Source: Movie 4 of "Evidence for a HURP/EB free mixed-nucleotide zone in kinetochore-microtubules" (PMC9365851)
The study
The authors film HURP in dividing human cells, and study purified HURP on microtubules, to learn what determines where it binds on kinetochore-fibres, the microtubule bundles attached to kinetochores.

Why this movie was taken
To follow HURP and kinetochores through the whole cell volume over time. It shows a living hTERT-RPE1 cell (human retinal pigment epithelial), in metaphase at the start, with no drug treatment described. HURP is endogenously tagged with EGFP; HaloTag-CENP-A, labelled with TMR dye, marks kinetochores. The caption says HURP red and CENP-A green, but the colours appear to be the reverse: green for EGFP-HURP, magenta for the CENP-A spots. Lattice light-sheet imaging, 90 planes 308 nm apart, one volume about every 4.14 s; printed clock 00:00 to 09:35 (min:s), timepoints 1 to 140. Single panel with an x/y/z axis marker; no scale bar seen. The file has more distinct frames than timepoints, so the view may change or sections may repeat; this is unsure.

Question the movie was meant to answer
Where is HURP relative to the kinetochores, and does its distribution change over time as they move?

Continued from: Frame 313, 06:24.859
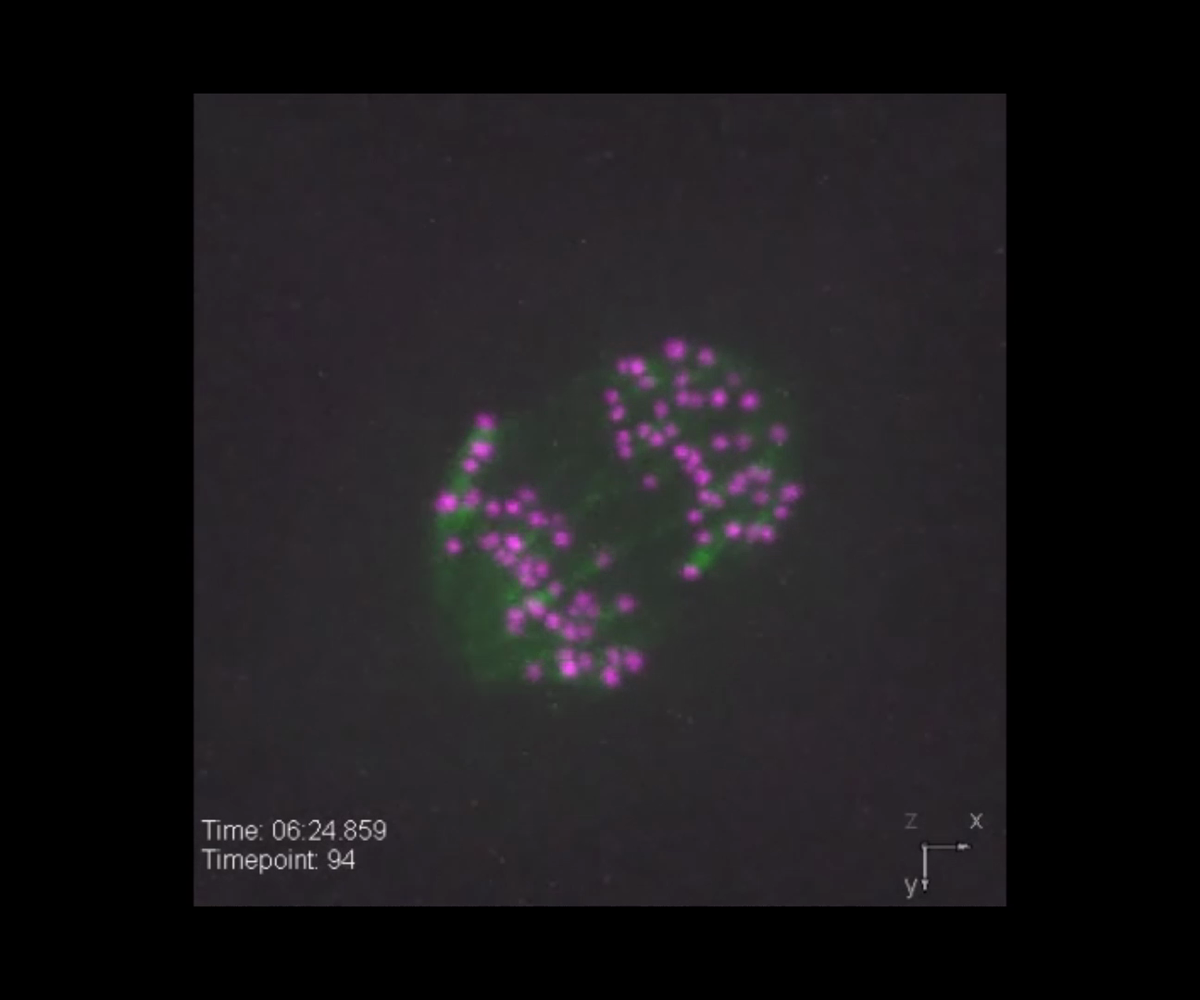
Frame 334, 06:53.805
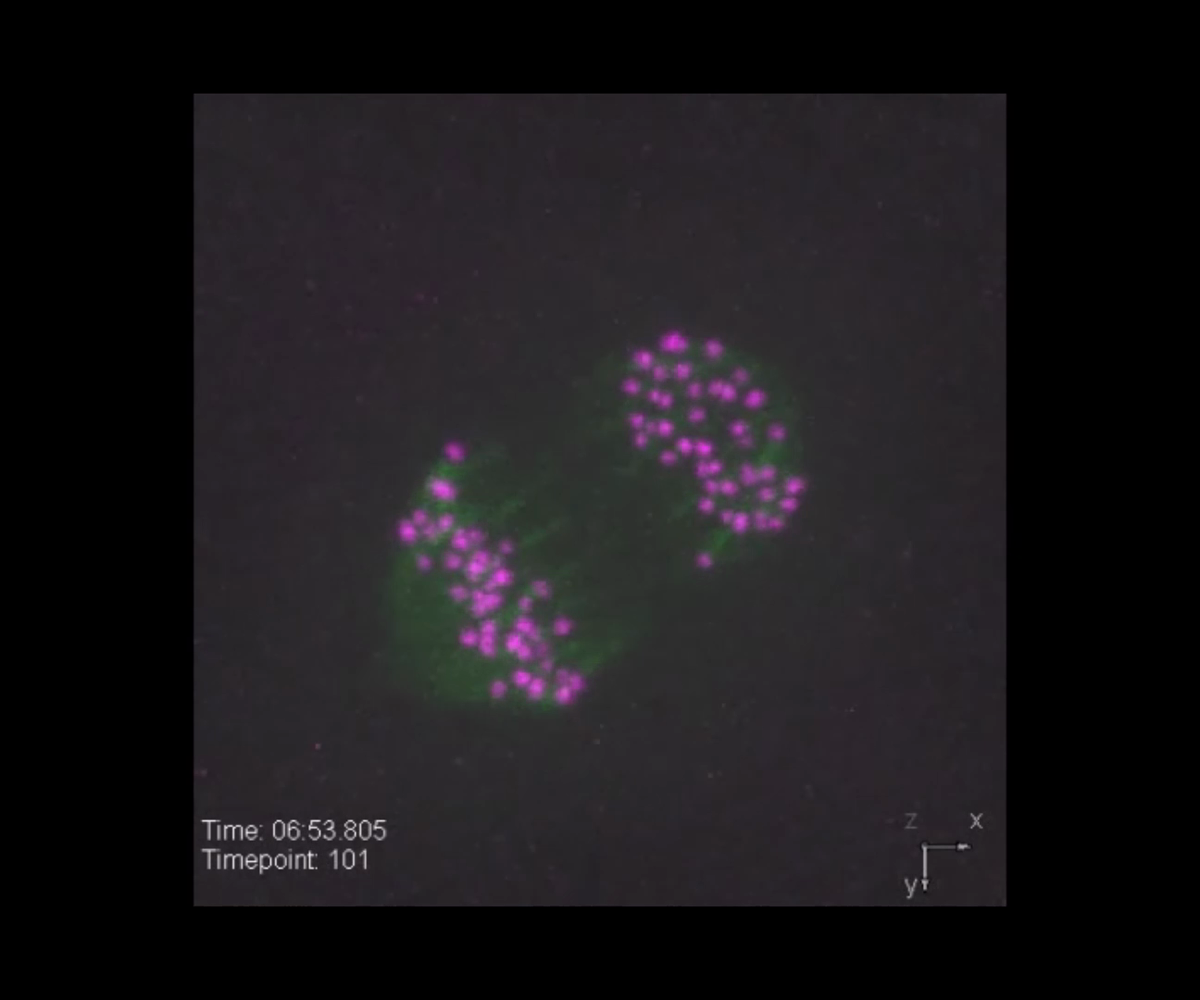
Spindle elongation (anaphase B) now probably does much of the separating: the lower-left kinetochores and the outer edge of their half-spindle shift outward together by a similar amount, whereas k-fibre shortening alone would bring them closer. The upper-right set's outer margin moves much less, so elongation, with perhaps some whole-spindle drift, appears one-sided. Both sets also tighten as laggards catch up, so poleward movement continues for some chromosomes.

HURP is redistributing further. Its bright stretches behind the flank kinetochores fade, and the trailing upper-right kinetochore loses most of its stretch between about 06:37 and 06:53, leaving a thinner, dimmer one. Parallel HURP streaks aligned with the spindle axis, already faintly present, stand out in the cleared gap from about 06:37, mostly beside the lower-left set. Many have no CENP-A spot at their inner end, so they probably lie on interpolar or bridging microtubules. They do not brighten as the gap opens, since the signal in the gap keeps falling. Departing kinetochores and k-fibres unmasking weak existing signal is therefore a simpler explanation than new binding.

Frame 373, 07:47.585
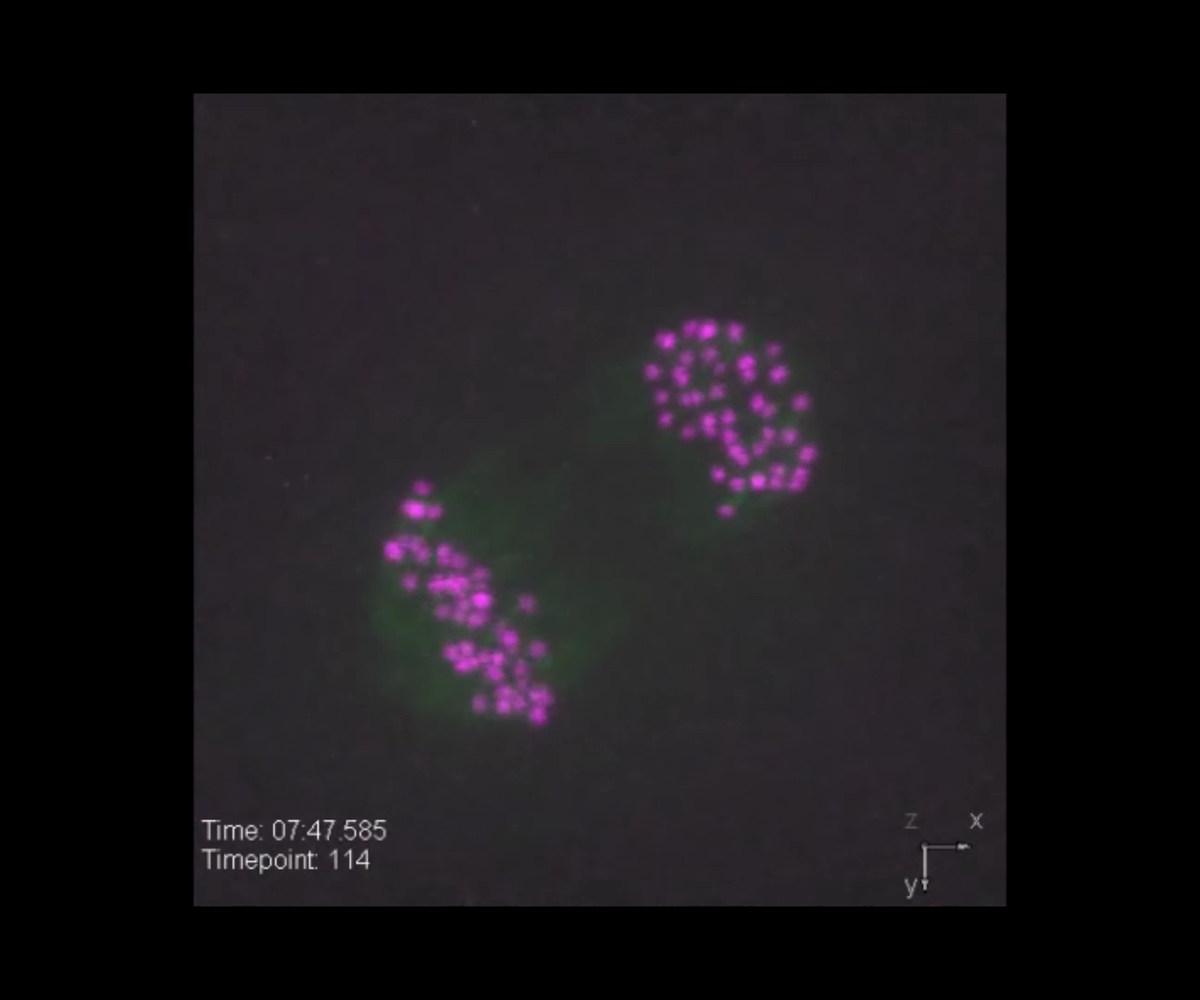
The cell continues through anaphase B, and elongation now looks two-sided: both CENP-A sets shift outward by roughly similar amounts over 54 s, so the earlier one-sided motion was temporary or included spindle drift. In other cells, antiparallel microtubules sliding apart and cortical dynein pulling on the poles drive this step. Some chromosome-to-pole movement also persists, because the trailing upper-right kinetochore travels further than its set and nearly rejoins it.

HURP's local enrichment weakens as this happens. The stretch poleward of that trailing kinetochore shortens as the kinetochore closes on its set. It is clear to about 07:10, and only a faint, short remnant, still above the level beside most other kinetochores, is left at 07:47. The axial streaks in the gap dim with the surrounding haze, which stays strongest beside the lower-left set, while the middle of the gap stays dark. HURP may be leaving microtubules as the fibres shorten and mitotic kinase activity changes, but bleaching, defocus or tilt could contribute. The kinetochore-proximal zone seen in metaphase is therefore not kept unchanged through anaphase.

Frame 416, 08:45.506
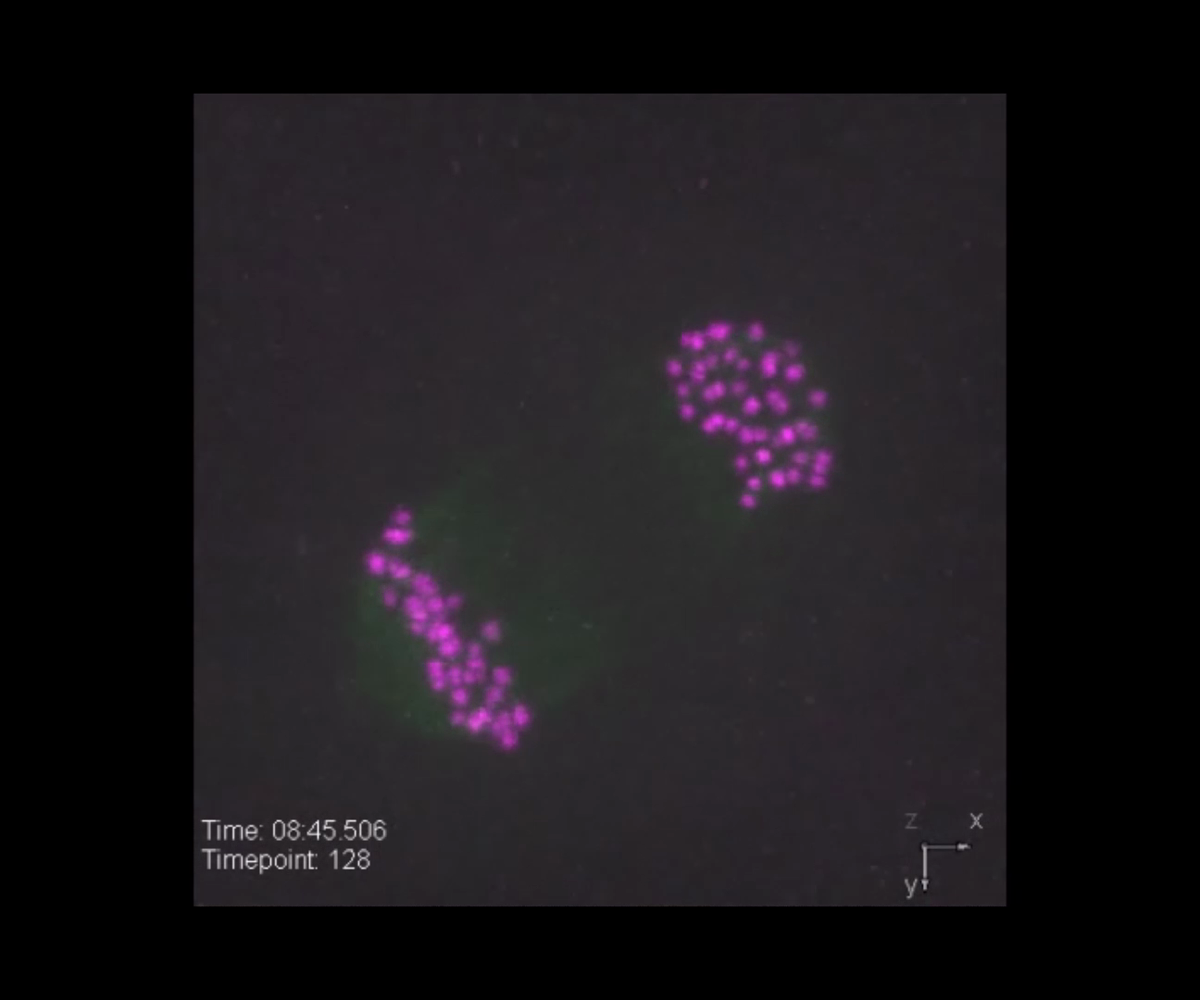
The cell keeps separating its two chromosome sets, mainly by anaphase B. Both CENP-A sets shift outward over 58 s, the lower-left one further, which is probably uneven elongation plus some whole-spindle drift. The lower-left set also narrows to a thin band, lies slightly closer to the outer edge of its HURP-marked half-spindle, and its one inward straggler moves closer to it. Residual poleward movement and chromosome clustering therefore probably contribute, although a small tilt would also narrow the band.

HURP continues a steady decline. The faint axial streaks beside the lower-left set remain just distinguishable near 08:00 and merge into haze by 08:45, with no convincing recovery. The last kinetochore-linked remnant, on the poleward side of the trailing upper-right kinetochore, fades to background over the same interval, as that kinetochore settles beside its set. What remains is weak, diffuse signal on both sides of the lower-left set, with no bright stretch tied to individual kinetochores. Late-anaphase kinetochores thus travel without the HURP zone they had in metaphase, whether through detachment, k-fibre shortening or bleaching.

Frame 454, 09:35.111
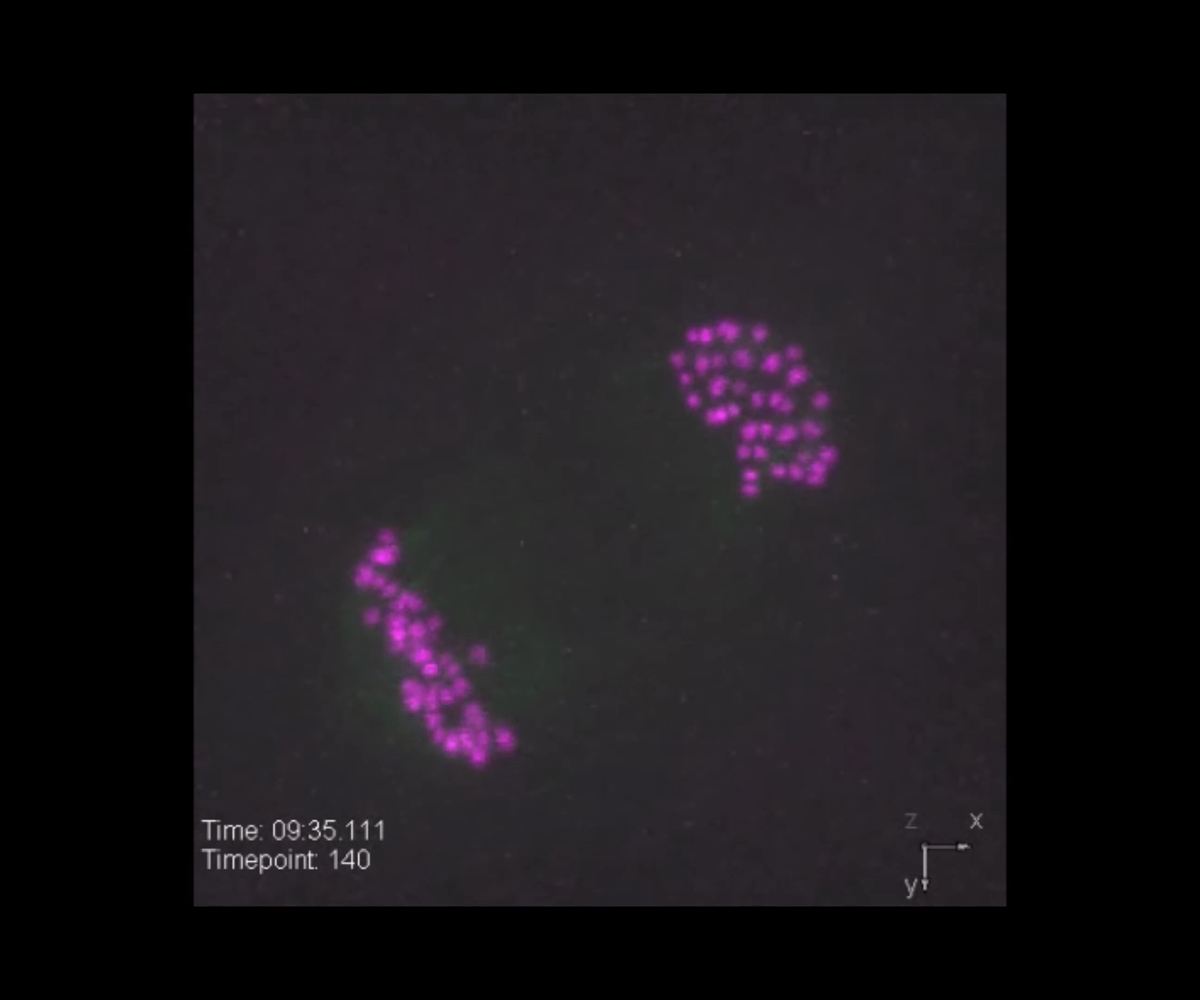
The cell is still in anaphase B, with the two chromosome sets now moving largely as units and separating at about a third of their speed between 06:04 and 06:53. The lower-left CENP-A set moves outward over 50 s, much further than the upper-right set, again suggesting uneven elongation or added whole-spindle drift. Its inward straggler keeps roughly the same distance from the set, so the catching up I noted has stalled and chromosome-to-pole movement there is probably almost finished. The trailing upper-right kinetochores still tuck slightly closer to theirs.

HURP dims further to a faint haze beside the lower-left set, with only hints of axial streaks. No bright stretch returns beside any kinetochore. CENP-A stays bright, but its TMR label bleaches independently of EGFP, so bleaching remains possible alongside detachment.

Overall, HURP enriches on kinetochore-proximal k-fibres in metaphase, where its spacing from the kinetochore tends to depend on the direction of movement. It accompanies some kinetochores in early anaphase, then loses that zone. This fits a redistributing protein, although the movie cannot identify what HURP reads on the microtubule.

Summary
The spindle holds bioriented sister chromatids under tension through k-fibres, then separates them. HURP, which stabilises k-fibres in earlier work, lay mainly on k-fibre stretches just poleward of the CENP-A-marked kinetochores. From 00:00 to about 05:00 the cell stayed in metaphase. Sister pairs oscillated along the spindle axis largely out of step, typically reversing after about 40 s, as in other RPE1 cells (PMC8629432, PMC12935310). The plate thinned until about 04:45, while the spindle outline hardly changed.

Between about 05:06 and 05:43 the kinetochore band split, and by 06:12 two sister sets were clear. In other cells, separase cleavage of cohesin triggers this step. The first separation probably combined k-fibre shortening with spindle elongation. From about 06:53 elongation seemed to dominate, and by 09:35 the sets moved largely as units and more slowly.

HURP accompanied flank and trailing kinetochores in early anaphase. Fainter axial streaks stood out in the gap around 06:37 to 06:53, and by 08:45 no kinetochore-linked stretch remained. EGFP had already fallen to about half by 03:10, probably through bleaching, but its brightest signal fell several times faster after anaphase began, so real loss or redistribution is likely too.

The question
The movie answers this partly. In metaphase HURP lies poleward of the kinetochores, concentrated on the nearby part of the k-fibre and fading toward the pole (00:00, 01:56). Its distribution tends to change with movement. On average over many pairs, HURP is concentrated close behind kinetochores moving poleward and relatively weaker near those moving away, where the fibre should be growing. Another metaphase cell in this set of movies shows the same kind of gap at single fibres. Overlap in depth hides it at most individual kinetochores here. In early anaphase short HURP stretches lie directly against some moving kinetochores (05:43, 06:24), then fade (07:47, 09:35). The movie cannot fully separate late detachment from bleaching, and it does not show what HURP recognises.

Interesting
One chromosome pair separates late, at 06:04 to 06:24, and its trailing upper-right kinetochore keeps a compact HURP stretch that weakens sharply by 06:53 but leaves a faint remnant until about 08:30. HURP may persist until a k-fibre finishes shortening. Confidence is low, since a second, deeper straggler in the gap carried little HURP; track HURP beside many lagging and leading kinetochores, correcting for bleaching and depth.

Axial HURP streaks without CENP-A at their inner ends stand out in the gap around 06:37. HURP may also bind interpolar or bridging microtubules in anaphase, perhaps unmasked rather than newly bound. Confidence is moderate that streaks exist, low on their identity; co-image PRC1 and tubulin.

The two sets differ in shape at 07:47 and 09:35: the lower-left is a narrow band, while the upper-right spreads as a broad disc. The plates are probably not parallel, perhaps because the poles turn independently or the spindle bends under uneven cortical pulling. Confidence is moderate, since one projection is seen; fit planes to the 3D kinetochore positions, with poles marked, and perturb cortical dynein.

